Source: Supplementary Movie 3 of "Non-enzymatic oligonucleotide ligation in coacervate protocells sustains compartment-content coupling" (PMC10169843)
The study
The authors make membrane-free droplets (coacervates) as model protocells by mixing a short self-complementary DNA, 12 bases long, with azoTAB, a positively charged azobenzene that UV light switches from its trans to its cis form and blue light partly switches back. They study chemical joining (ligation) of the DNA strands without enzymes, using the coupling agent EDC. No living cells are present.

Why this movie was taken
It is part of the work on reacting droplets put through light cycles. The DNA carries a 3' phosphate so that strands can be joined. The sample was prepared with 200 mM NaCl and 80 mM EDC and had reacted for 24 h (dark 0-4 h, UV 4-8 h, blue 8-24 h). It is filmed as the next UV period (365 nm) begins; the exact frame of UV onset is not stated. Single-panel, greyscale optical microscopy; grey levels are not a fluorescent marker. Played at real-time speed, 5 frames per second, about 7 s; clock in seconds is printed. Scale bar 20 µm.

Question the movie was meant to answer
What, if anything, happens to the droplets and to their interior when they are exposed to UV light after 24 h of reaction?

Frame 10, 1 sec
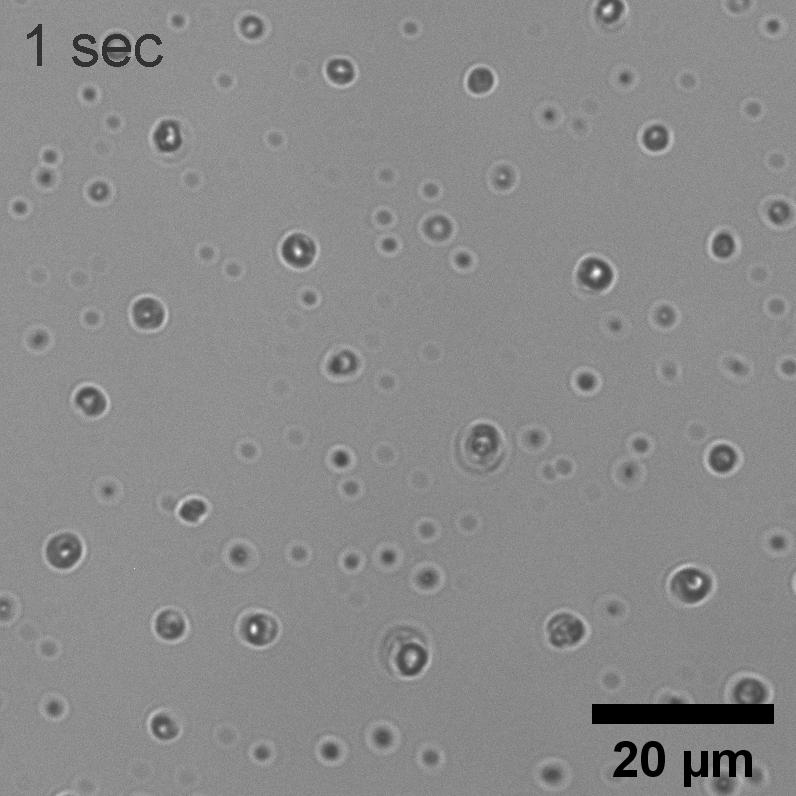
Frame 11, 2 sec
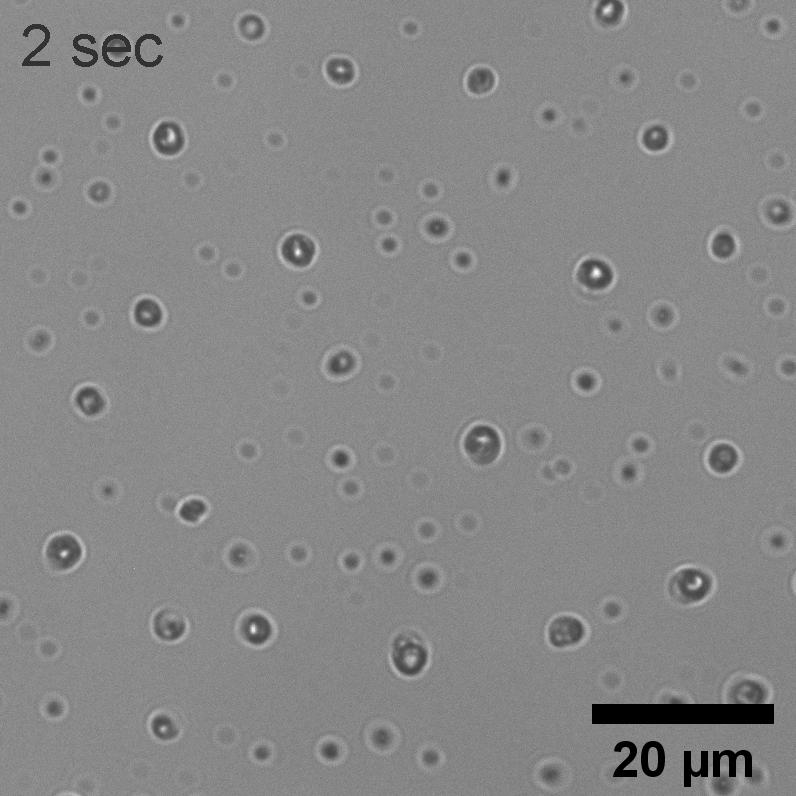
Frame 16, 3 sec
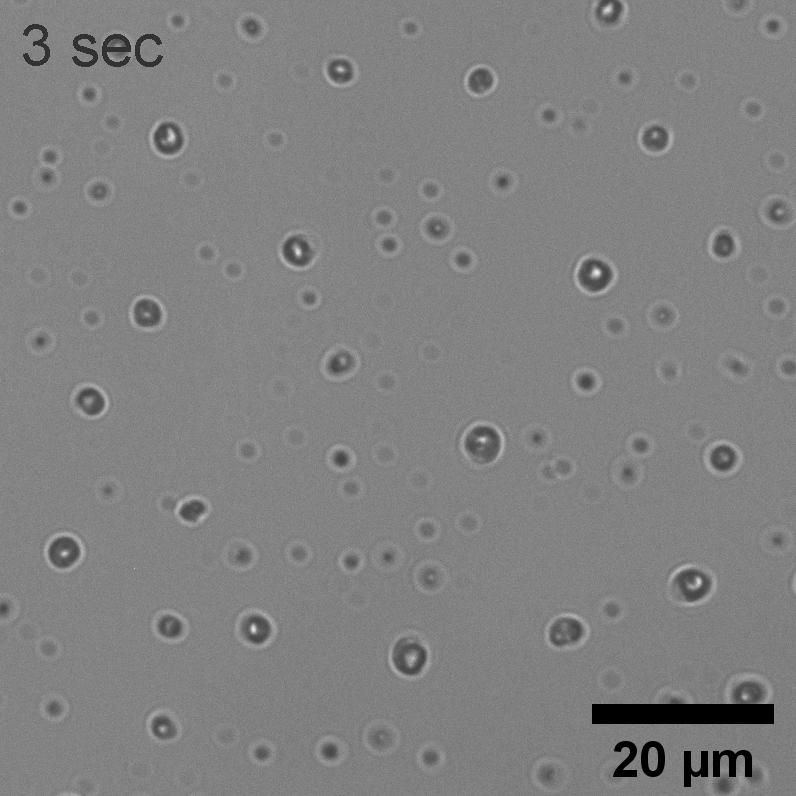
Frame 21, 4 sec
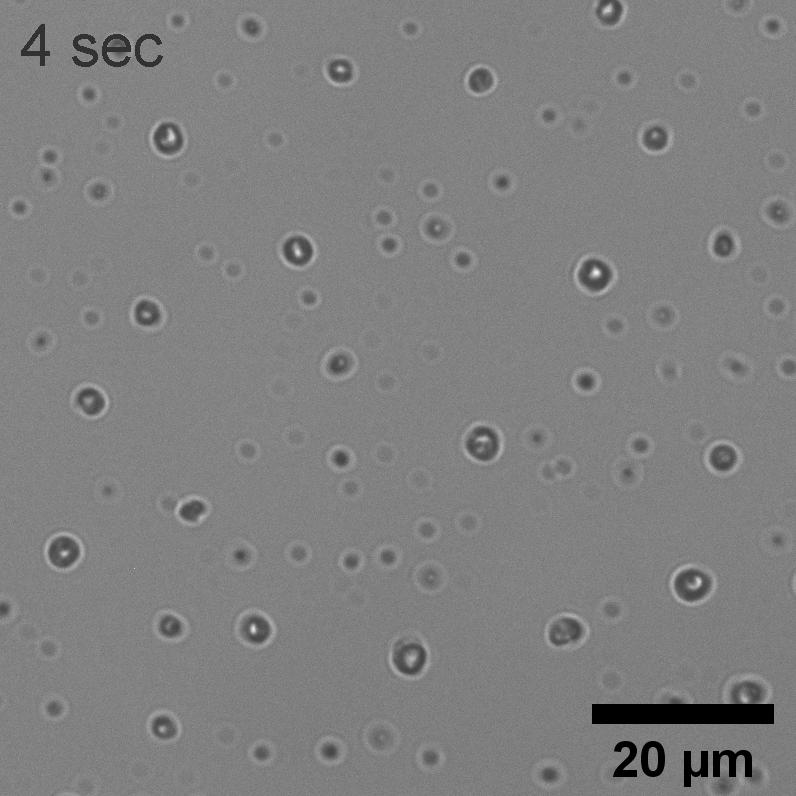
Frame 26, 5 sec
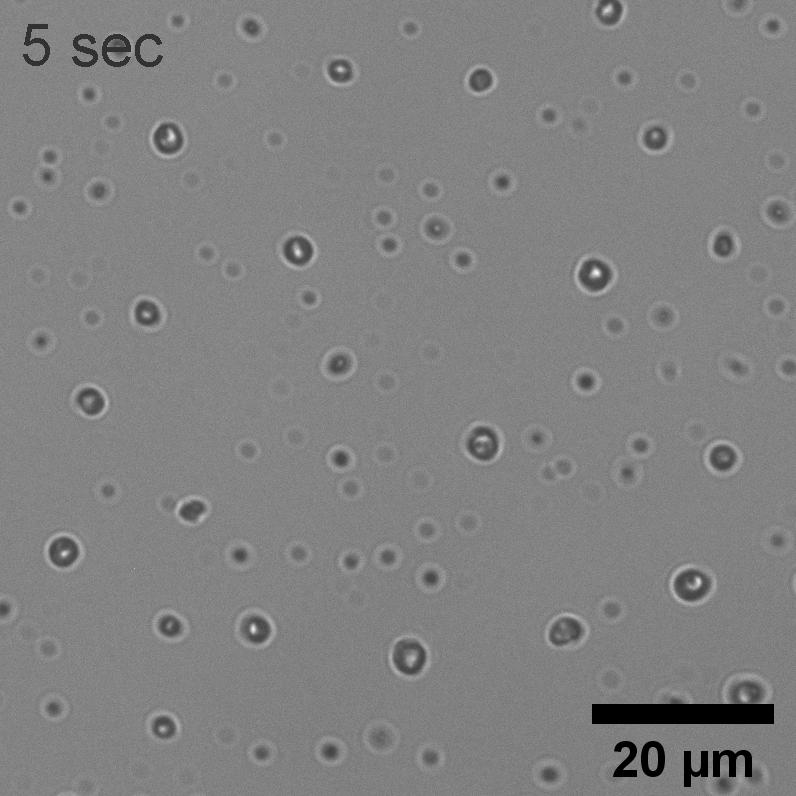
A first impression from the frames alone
Small surviving droplets go dense, then pale and ring-like, then dense again under apparently continuous UV. Seen: about five small remnants are compact and dark around frames 9-11, pale or ring-like around frames 12-24, and dark again by frames 25-36, with little change in outer size and while neighbours stay constant. Background explains only one-way dissolution or survival, not recovery under the same UV. Inference: a composition overshoot could open transient dilute vacuoles that later close or are expelled. Alternatively, the droplet may first lose short DNA and swell, then condense again once enriched in resistant, probably longer strands. Movement of single droplets in depth or a passing refractive-index match could imitate part of this.

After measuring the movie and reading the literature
Droplets re-darken because UV probably stops
A minority of the droplet remnants really fade and then darken again, but most of these turn round within a frame or two of an abrupt change in the brightness of the whole image, so the likely cause is that the UV went off and the imaging light began to switch the molecules back.

The first reader saw small remnants go dark, pale and dark again, and took this as recovery under constant UV. The optical change is real. That UV stayed on is doubtful, but no shutter record is available to settle it.

After UV begins at frame 8, the outer phase dissolves within about two frames and some remnants keep fading. I chose faders using frames 10-21 only, so that recovery was not built into the choice. Of 76 remnants, 22 had lost over 10 % of their contrast by frames 18-21; 21 of these 22 regained over 10 %. Another 39 hardly changed and 14 had darkened early. This is a minority behaviour, although wider than the five first listed.

Most faders turn together: 19 of 22 switch from falling to rising slope, and the number darkening goes from 9 at the step into frame 21, to 13, then 19 of 22. Empty background changes at nearly the same time. It falls along a saturating curve to frame 21, drops slightly more at frame 22, and then climbs in a straight line. Noise follows the mean, so these are real photons. The match is not perfect: the faders' minimum is broad, frames 19-22, and their slope change is largest at frame 20.

The paper supplies a likely link. Cis-azoTAB absorbs more than trans at about 440-520 nm, so the background can act as a gauge of cis content. Sudden steady brightening suggests that cis is being lost. The simplest reading is that UV stopped and imaging light began to reverse the switch, letting droplets condense again (phase diagram). In Movie 4, blue light turns pale discs dark at nearly unchanged size. Movie 1 has no remnants to test.

Unchanged outer size does not prove constant droplet size: several faint remnants share almost one image profile whatever their contrast, as tiny defocused objects would. Pale centres need not be vacuoles.

Evidence against this reading: some remnants re-darken before frame 22, most large cores do not grow afterwards, and many remnants do not respond. The early cases could be internal reorganisation, rotation or height change.

The paper reports UV removal of the outer phase and blue-light regrowth around cores (Fig. 4), not recovery in this movie. Another azobenzene-DNA study limited bright-field exposure during UV. I score this as probable known photoreversal after an unmarked change of light: a caution against treating frames 23-36 as UV steady state.

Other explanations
1. Composition overshoot or enrichment in longer strands under constant UV (first reader). For: about six remnants re-darken singly before frame 22, and the faders' minimum is broad (frames 19-22). Against: 19 of 22 reverse slope around one time, beside a field-wide background kink. 15 %.
2. Transient vacuoles that close or leave. For: bright centres in (578,429) and (228,437). Against: defocus also gives bright centres; total dark contrast halves and returns; does not explain shared timing. 10 % as a contributing process. Untested: needs confocal stacks.
3. Vertical motion or reorientation of single droplets. For: abrupt pattern flips in (191,98), (340,40), (438,536). Against as common cause: 12 stable neighbours vary only about 6 %. 5 % for the common recovery; about 50 % for the early flips. Untested: no z-stack.
4. Imaging lamp or display change alone. For: background changes by about 5 %. Against: recovery remains after background and neighbour normalisation. 3 %.
5. UV dimmed, or blue/visible light added, near frame 22. Same chemistry; cannot be separated. 10 %, within the 78 %.

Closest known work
Nearest: PMC10169843 (opened; source). Same remnants and chemistry; regrowth around surviving cores reported under blue light. What is left: the same kind of re-darkening within the UV movie, with no blue light declared.
PMC12078559 (passages opened): azobenzene-DNA condensates dissociate under UV and reassociate in visible light; the authors spaced images to limit bright-field exposure during UV, the confound suspected here. Differs: covalent azobenzene, minutes to hours.
PMC4756681 (passages opened): repeated vacuole formation in polylysine/DNA droplets in an electric field, stopping when the field is off. Differs: field-driven, cavities confirmed by confocal imaging.
Abstract openings only: PMC8179374 (pH-driven multiphase coacervates); PMC9400878 (fuel-driven droplets decaying simultaneously whatever their volume).

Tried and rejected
My own synchrony count from a check (29 of 35 at one step) was rejected as the main evidence because its selection used late frames; replaced by a check. Single-object breakpoint fits are noisy (17-24.5, median trace 20.5). Lateral drift, identical consecutive frames, and display offset: excluded. Global brightness as the whole effect: excluded by neighbour normalisation; the neighbours themselves shift about 6 % with the background. Growth of large cores: mostly absent, slight in (180,502) 136->171 px and (774,550) 195->227 px, not used as support. A comparable background kink in Movie 1: not found.

